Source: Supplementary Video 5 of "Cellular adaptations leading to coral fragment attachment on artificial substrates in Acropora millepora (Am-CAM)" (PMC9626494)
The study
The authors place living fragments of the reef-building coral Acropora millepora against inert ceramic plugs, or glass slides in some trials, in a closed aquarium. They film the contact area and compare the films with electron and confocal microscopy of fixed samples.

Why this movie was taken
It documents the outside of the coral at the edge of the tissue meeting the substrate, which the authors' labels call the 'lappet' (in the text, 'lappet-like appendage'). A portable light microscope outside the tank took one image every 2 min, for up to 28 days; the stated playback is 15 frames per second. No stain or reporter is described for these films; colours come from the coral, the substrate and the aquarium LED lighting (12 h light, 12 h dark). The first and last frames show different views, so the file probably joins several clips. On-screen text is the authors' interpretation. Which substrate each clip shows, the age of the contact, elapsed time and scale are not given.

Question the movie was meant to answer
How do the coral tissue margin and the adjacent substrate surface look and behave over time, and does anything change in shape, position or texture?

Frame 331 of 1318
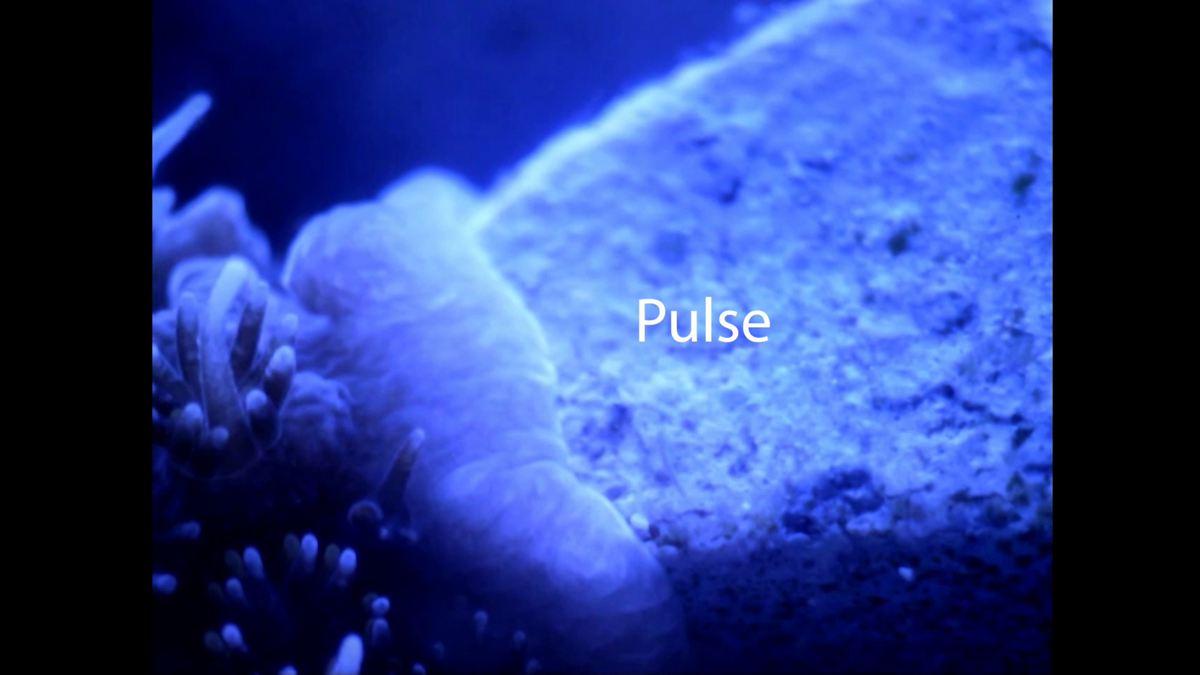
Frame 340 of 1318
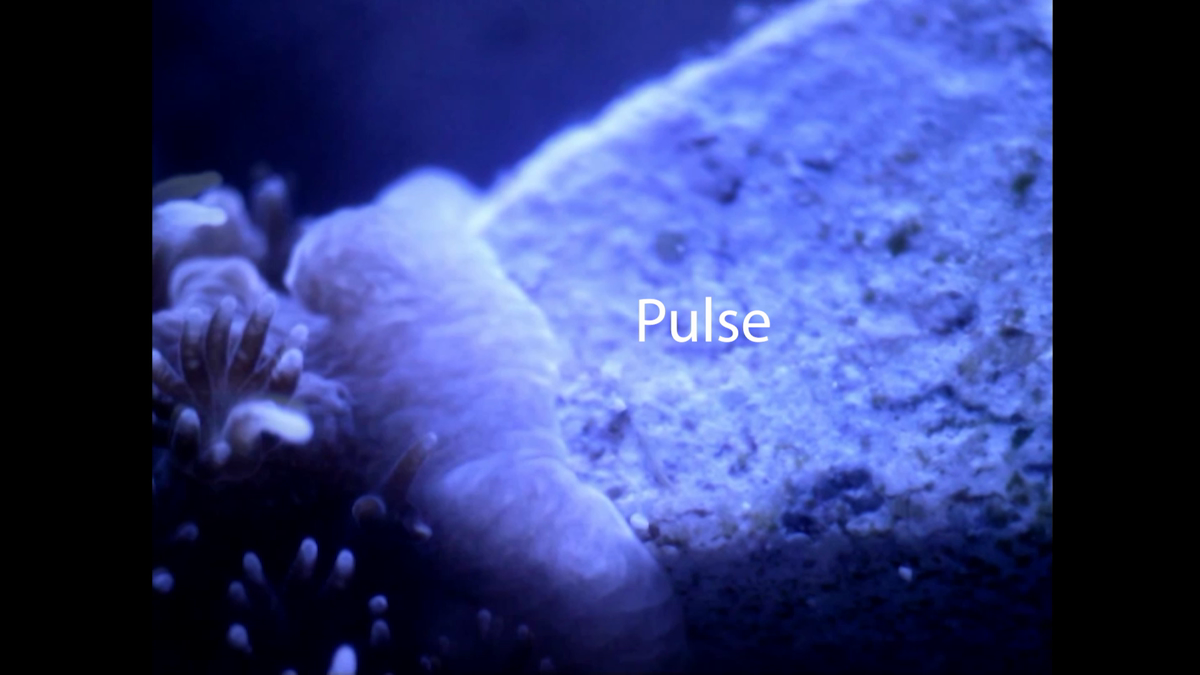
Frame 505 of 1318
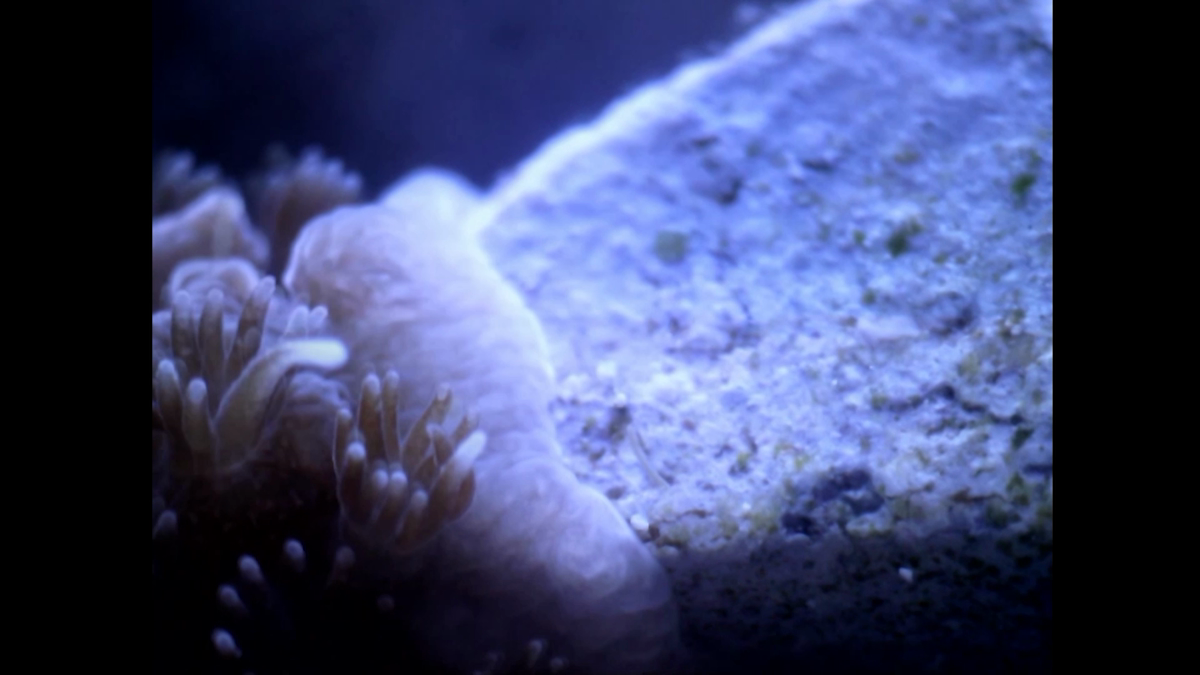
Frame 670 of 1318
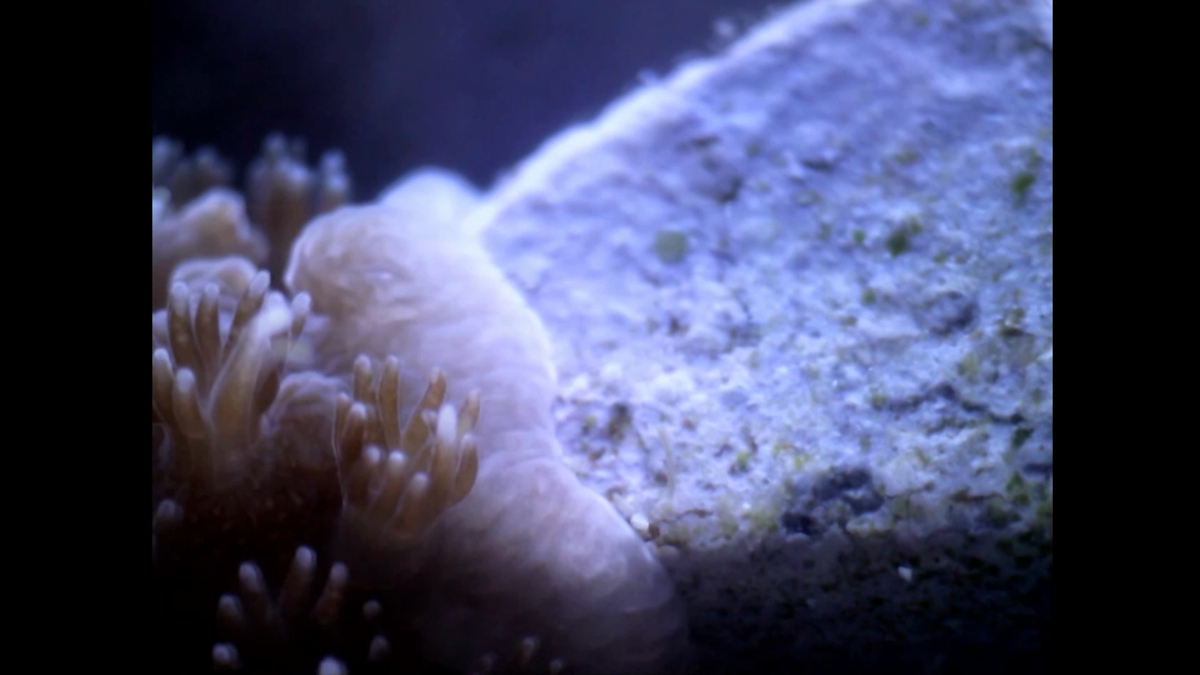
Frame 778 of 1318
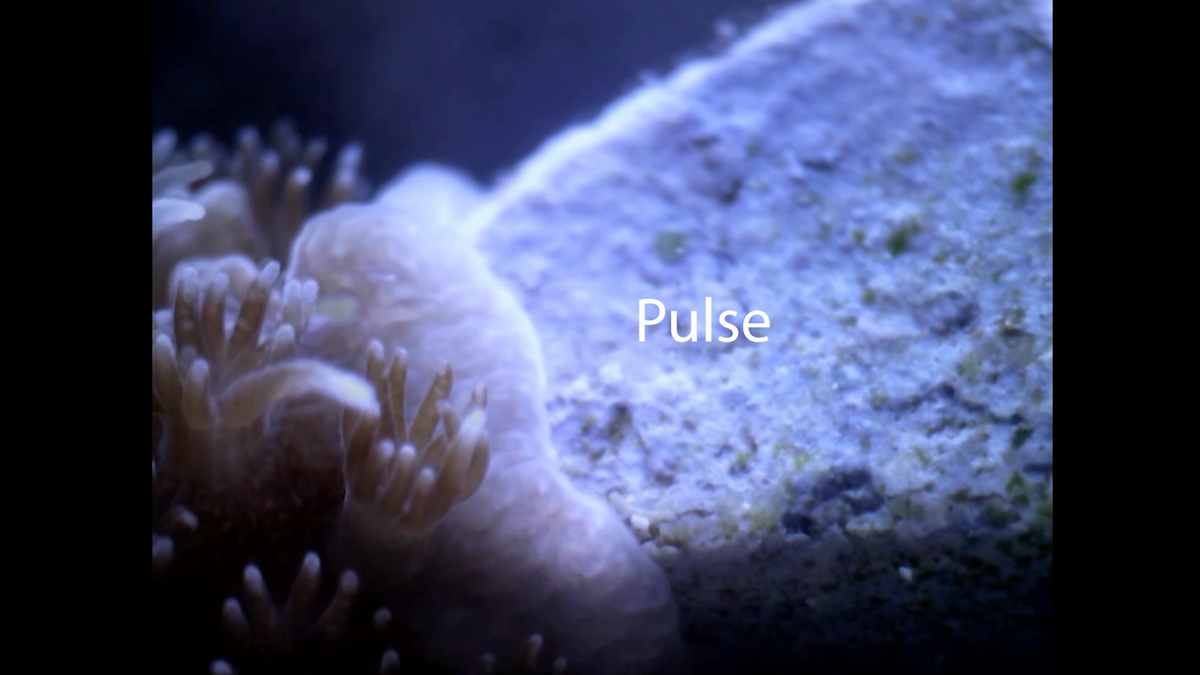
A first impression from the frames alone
The lobe's pulse is a travelling bulge whose direction can reverse, followed by overshoot and slow refilling. Seen: labelled pulses travel from upper to lower border near frames 337-355 and 520-538, but from lower to upper near 748-763. Each crosses the lobe in about 15-20 frames; the border then retracts past its old line and recovers slowly, while substrate pits stay fixed. Known: cnidarian epitheliomuscular cells can move shared gastrovascular fluid. Inference: waves starting at either end fit an excitable contractile tissue with more than one initiation site better than one-way flow from a single polyp. Repeated bulging without net advance could serve to probe, flush or press the margin against the ground.

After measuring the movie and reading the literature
Coral edge swells in waves that reverse
On one lobe at the growing edge of one coral, three slow swellings crossed the whole margin, two in one direction and one in the opposite direction.

What could not be tested comes first: nobody traced fluid, blocked muscle or nerve, or filmed a second comparable lobe. The cause of the motion is therefore open, and everything below concerns one lobe of one Acropora millepora fragment.

This coral attaches by a thick, pale, polyp-free margin, the lappet. The source paper says pulsed contractions 'circulate' around it. I asked whether the pulse travels and whether it can turn round.

Both are seen. In kymographs along the border, a pulse is a local outward bulge, then a quick retraction behind the former line, then slow refilling. Three pulses crossed the whole lobe. Two ran from upper to lower end at nearly equal pace, 19.8 and 19.4 frames per 350 px; one ran from lower to upper, taking 11.7. The order of bulge, retraction and refilling is the same in each, so the upward wave is not a clip played backwards. Substrate drift stayed under 2 px.

Two further events were missed by the first reader. Near frame 202 a pulse crossed only the upper half, moving up, though its slope interval reaches zero. Near frame 183, as polyps withdrew, all 50 tracked positions contracted almost together.

Some results weigh against a tidy story. The event near 127 has no certain direction, since two measures disagree. The upward wave is poorly tracked at its lowest block. One of eleven quiet windows gave 15 of 50 apparent retractions. Colour steps at frames 340 and 520 fall near two of five events, so a light trigger is possible.

The best reading is an active contractile wave in the epitheliomuscular layers that the paper shows in the lappet, at about 60%. Pumping by polyps at either end is less likely, because pressure should even out quickly and would not leave a contracted trough; that is inference, and it is not excluded. Excitability and several starting sites are not shown. The absent lower half near 202 might be refractoriness, but the contraction near 183 confounds it. Real speed is unknown.

The nearest paper is the source itself, which already has the travel. Reversal, overshoot, the half-lobe pulse and the contrast with synchronous contraction were not found in the parts read; Figs 8 and 9, also on the lappet, were not opened. Pulsed peripheral tissue is known in a mushroom coral and pulsing growing tips in a hydroid. This is a new case of a known kind, from three full waves in one lobe.

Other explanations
1. Polyps at each end pump fluid into a passive lobe (about 25%). For: polyps adjoin the lobe. Against, by inference only: pressure should even out faster than the many frames taken, and a passive lobe would not be left contracted below baseline. Not excluded.
2. Nerve-paced peristalsis is a form of the main explanation and cannot be separated here. The near-synchronous contraction near 183 shows faster coordination is also possible.
3. A small animal moving under the tissue (about 5%). For: two-way bulge. Against: retraction beyond baseline with refilling, and none seen emerging.
4. Artefact (about 2%). Colour steps at 340 and 520 raise the question, but substrate drift is under 2 px, borders stay continuous, and the upward wave has no large step at its start. Backward playback is excluded for the upward wave because bulge, fast retraction and slow refilling keep the same order.
5. Another cause or a mixture (about 8%). A light step could also act as a trigger for any of these: 2 of 5 events fall near colour steps, which may be camera correction; 3 of 5 do not.

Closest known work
PMC9626494 (source, opened): nearest. Same lobe and pulse, said to circulate. Left as possibly new: reversal (1 of 3 full waves), the overshoot with slow refilling, the half-lobe event, and the contrast with one near-synchronous contraction.
PMC11753679 (opened, passages): Cycloseris moves by pulsed inflation and contraction of peripheral tissue; earlier work attributing this to tissue peristalsis is cited. Same kind of movement; free-living solitary coral; no reversing wave along an attached margin in the passages read.
PMC4659590 (opened, passages): Podocoryna stolon tips pulse while advancing and adhering, lumen period about 225-450 s, stopped by blebbistatin. Hydrozoan and tip extension, not a wave along a margin.
PMC4830954 (opened, passages): burrowing turbinoliid corals expand and contract peripheral tissue; no reversal in the passages read.
Anemone pedal waves and peristalsis are a lead from memory only; searches found no paper to test it.

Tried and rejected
Activity-peak timing alone disagreed with retraction timing for the first event, so its direction was left open. Positions s 130-200 were excluded because tracking failed. Optical flow was confused by tentacles. Time calibration was abandoned because the frame-to-image ratio is unknown. Drift, splice and backward playback were considered and judged unable to explain the reversal. No other clip gave a usable second lappet border.

